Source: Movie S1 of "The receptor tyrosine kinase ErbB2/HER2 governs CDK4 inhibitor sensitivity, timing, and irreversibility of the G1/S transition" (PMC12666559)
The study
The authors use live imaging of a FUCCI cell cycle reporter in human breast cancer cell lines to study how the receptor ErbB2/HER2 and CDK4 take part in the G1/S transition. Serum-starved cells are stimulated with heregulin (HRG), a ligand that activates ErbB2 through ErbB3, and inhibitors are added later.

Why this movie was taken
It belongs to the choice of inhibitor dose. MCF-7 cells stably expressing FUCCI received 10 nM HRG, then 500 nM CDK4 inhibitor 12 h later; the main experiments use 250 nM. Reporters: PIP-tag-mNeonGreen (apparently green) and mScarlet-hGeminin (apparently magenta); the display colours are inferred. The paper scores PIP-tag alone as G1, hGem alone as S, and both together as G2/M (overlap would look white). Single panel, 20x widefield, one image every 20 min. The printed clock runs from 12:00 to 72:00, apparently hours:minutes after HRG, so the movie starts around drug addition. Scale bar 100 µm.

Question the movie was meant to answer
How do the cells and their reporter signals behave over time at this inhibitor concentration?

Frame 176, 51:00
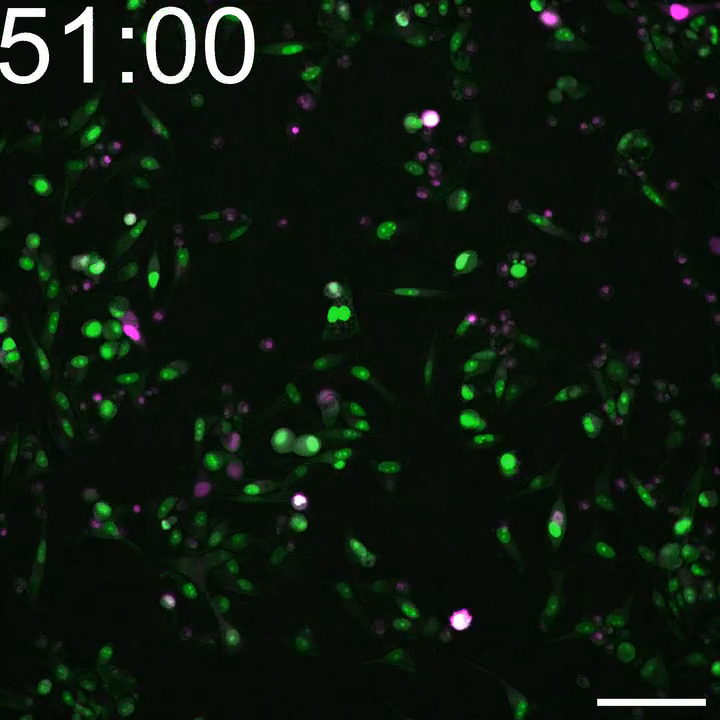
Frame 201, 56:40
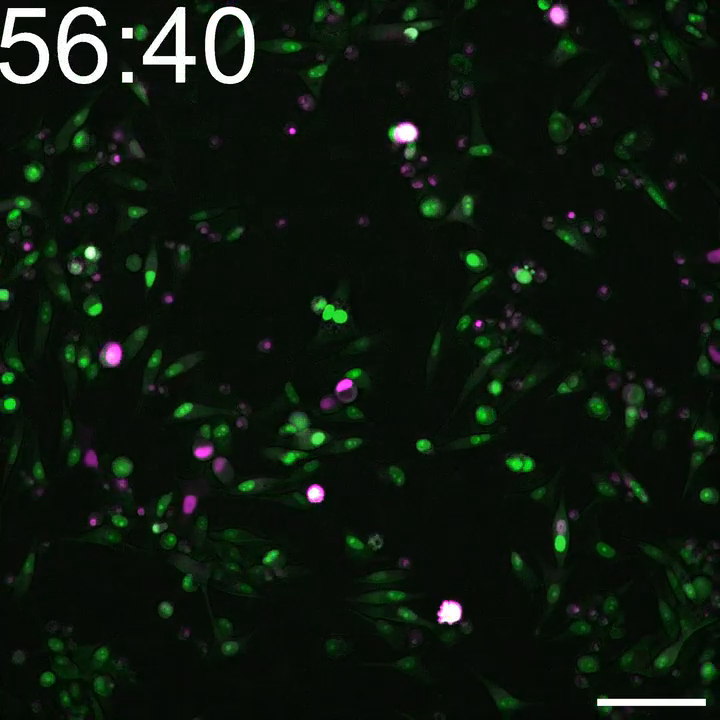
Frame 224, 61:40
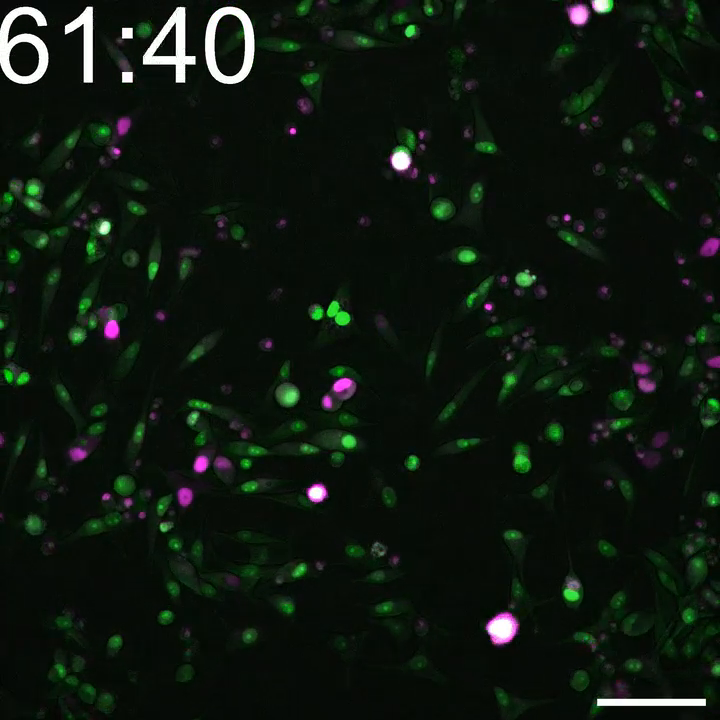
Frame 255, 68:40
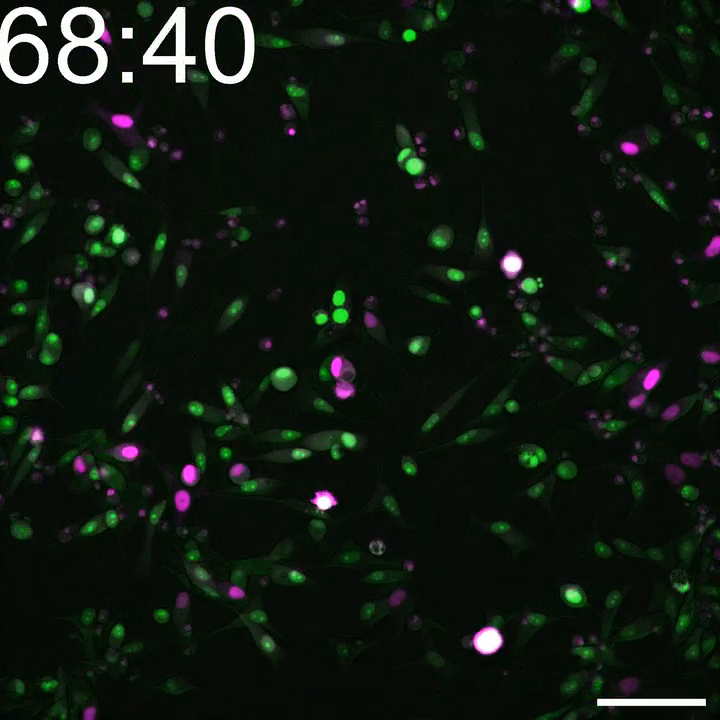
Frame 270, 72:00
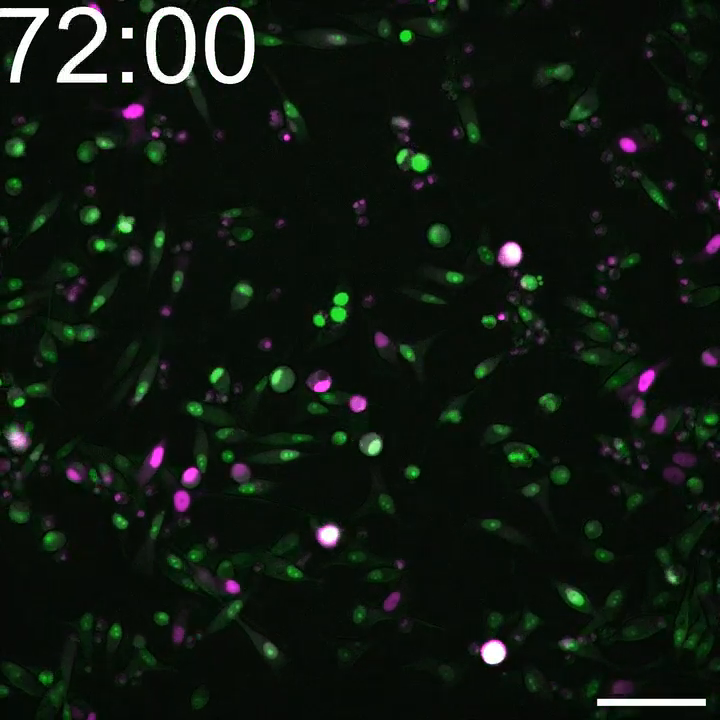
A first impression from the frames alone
Late Geminin-only cells often have cap- or crescent-shaped nuclei beside a round pale body, perhaps cell-in-cell structures linked to escape from arrest. Seen: several new Geminin-only cells share a signet-ring form. One on the central island's right side has a nucleus flattened into a crescent around a pale sphere for many hours. Two lower cells show a Geminin-rich cap on a paler round half, and the left-island entrant briefly looks similar near 56:20-58:00. Some pale rounded bodies are visible before Geminin becomes strong (49:40-51:00). Known: MCF-7 cells form entotic cell-in-cell structures, and the outer nucleus is pushed into a crescent. Inference: engulfing a neighbour or dead remnant might feed or otherwise help a cell bypass the arrest. Alternatively, vacuolation and S-phase entry may both be drug effects. Some PIP-tag-dominant cells also have cap nuclei, so the association needs counting.

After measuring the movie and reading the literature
Off-centre nuclei in late S-phase entrants: mostly ordinary rounding
About 6 of roughly 23 breast cancer cells that were in S phase late under a CDK4 inhibitor showed the nucleus as a cap beside a pale body, but only 1 had a clear dark cavity and no swallowed cell was seen, so one movie without a membrane marker gives no evidence that engulfing a neighbour helped cells escape arrest.

What cannot be tested comes first: with no membrane dye, lysosomal stain, brightfield or matched controls, this movie cannot prove what any pale body is, or whether it affects the cell cycle.

Under 500 nM CDK4 inhibitor many cells die, most survivors sit in G1, and from about 48 h some nuclei lose PIP-tag and gain Geminin. The first reader saw signet-ring forms among these and asked whether the cells had engulfed neighbours.

The shapes exist in a minority. Of about 23 Geminin-positive cells in five sampled frames, 6 were scored at least once as a cap in a rounded body and 1 had a clear dark lumen. The two lower central cells are smooth single ovals with a bar or cap nucleus in uniform grey, without inner rim or second nucleus. The left-island cell rounds beside green neighbours for some hours and spreads again with a smooth nucleus. I read these as rounded cells with off-centre nuclei, partly overlapped by neighbours.

One set of numbers goes against me. In a colour-hidden gallery, caps were commoner among Geminin snapshots (16/67) than PIP snapshots (5/87), and higher in every frame. But 6 cells supplied all 16, I had already seen the colours, and by the last sample it was 2/23 against 2/27. An early cluster in neighbouring cells is seen; a general property of entrants is not.

In the crescent cell, a check shows two dim touching cells with a dark seam and spot between them at frames 167-174, then one arching over the other at 176-180 while Geminin rises in both, then the partner moving off and the lumen remaining for about 19 h. The spot precedes strong Geminin by about 1-2 h, which also favours the first reader's order of events, in one cell. Green inside is 3-10 units against 20-38 in the ring at frames 186-200, so no living reporter cell is inside. A fluid cavity is likeliest; a digested inner cell is possible.

Movie S2 has a vacuolated cell that is double-positive, one weak comparison. The nearest paper opened, PMC10669708, already shows MCF-7 engulfers with empty-looking vacuoles lasting 12-15 h; mitotic cell-in-cell in MCF-7 is also known. What is left as new is one pair. The source paper reports late S entry and drug death, not these shapes, in the text, Figure 3 and supplement legends I read; the other figures were not opened as images. Scoring matched neighbours before onset, with a membrane dye, is the deciding experiment.

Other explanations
(a) Cell-in-cell with a digested inner cell: fits the crescent and the long-lived empty-looking vacuole (PMC10669708); against, 0 internalisations seen among the 3 cells or groups followed closely, and in the crescent pair the partner left with its signal intact. About 0.2 for the crescent cell, 0.05 for each other cap cell. (b) Engulfment causes escape from arrest: for it, the dark spot (f167-174) precedes strong Geminin (f176-180) by about 1-2 h in 1 cell, and caps are commoner among Geminin cells; against it, about 17 of 23 Geminin cells were never scored as caps and 5/87 PIP snapshots were. Causal test not possible here. About 0.03. (c) Drug-induced vacuolation independent of S entry: fits the double-positive vacuolated cell of Movie S2; about 0.3 as the origin of the one cavity. (d) Widefield overlap: contributes to the left entrant at f193-208 and the right-edge cell beside a round green body at f210.

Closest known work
Nearest, opened in passages: PMC10669708, doxorubicin-treated MCF-7 engulf neighbours into a vacuole that stays seemingly empty 12-15 h before shrinking. Same: cell line, long-lived empty-looking round vacuole. Differs: DNA damage, most survivors non-proliferating, engulfment directly seen. Left as new: only that 1 cavity-bearing cell and its touching partner turned Geminin-positive under a CDK4 inhibitor. PMC5505699 (opened in passages): adherent MCF-7 form cell-in-cell at mitosis, hosts prone to division failure; no CDK4 inhibitor. PMC12524069 (opened in passages): MCF-7 entosis under matrix-deprived conditions, insensitive to MEK inhibitors. PMC9102690 (opened in passages): review; host nucleus is deformed, inner-cell amino acids can feed the host. PMC10907354 (abstract only): crescent outer nucleus as the hallmark. PMC9632905 (abstract only): senescent tumour cells engulf neighbours. No search result linked engulfment to escape from CDK4/6 inhibition.

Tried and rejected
Solidity as a crescent measure: no class difference, but it misses the visible crescent cell (0.93-0.95), so not counted as evidence. Pooled Fisher tests: pseudoreplicated. Lumen search: red at f206 went the wrong way and late values touch overlaps. Entrant tracks: too contaminated for a rate. Matched-neighbour scoring before onset, the test the first reader asked for, was not done. Searches for entosis with CDK4/6 inhibitors gave no direct match.

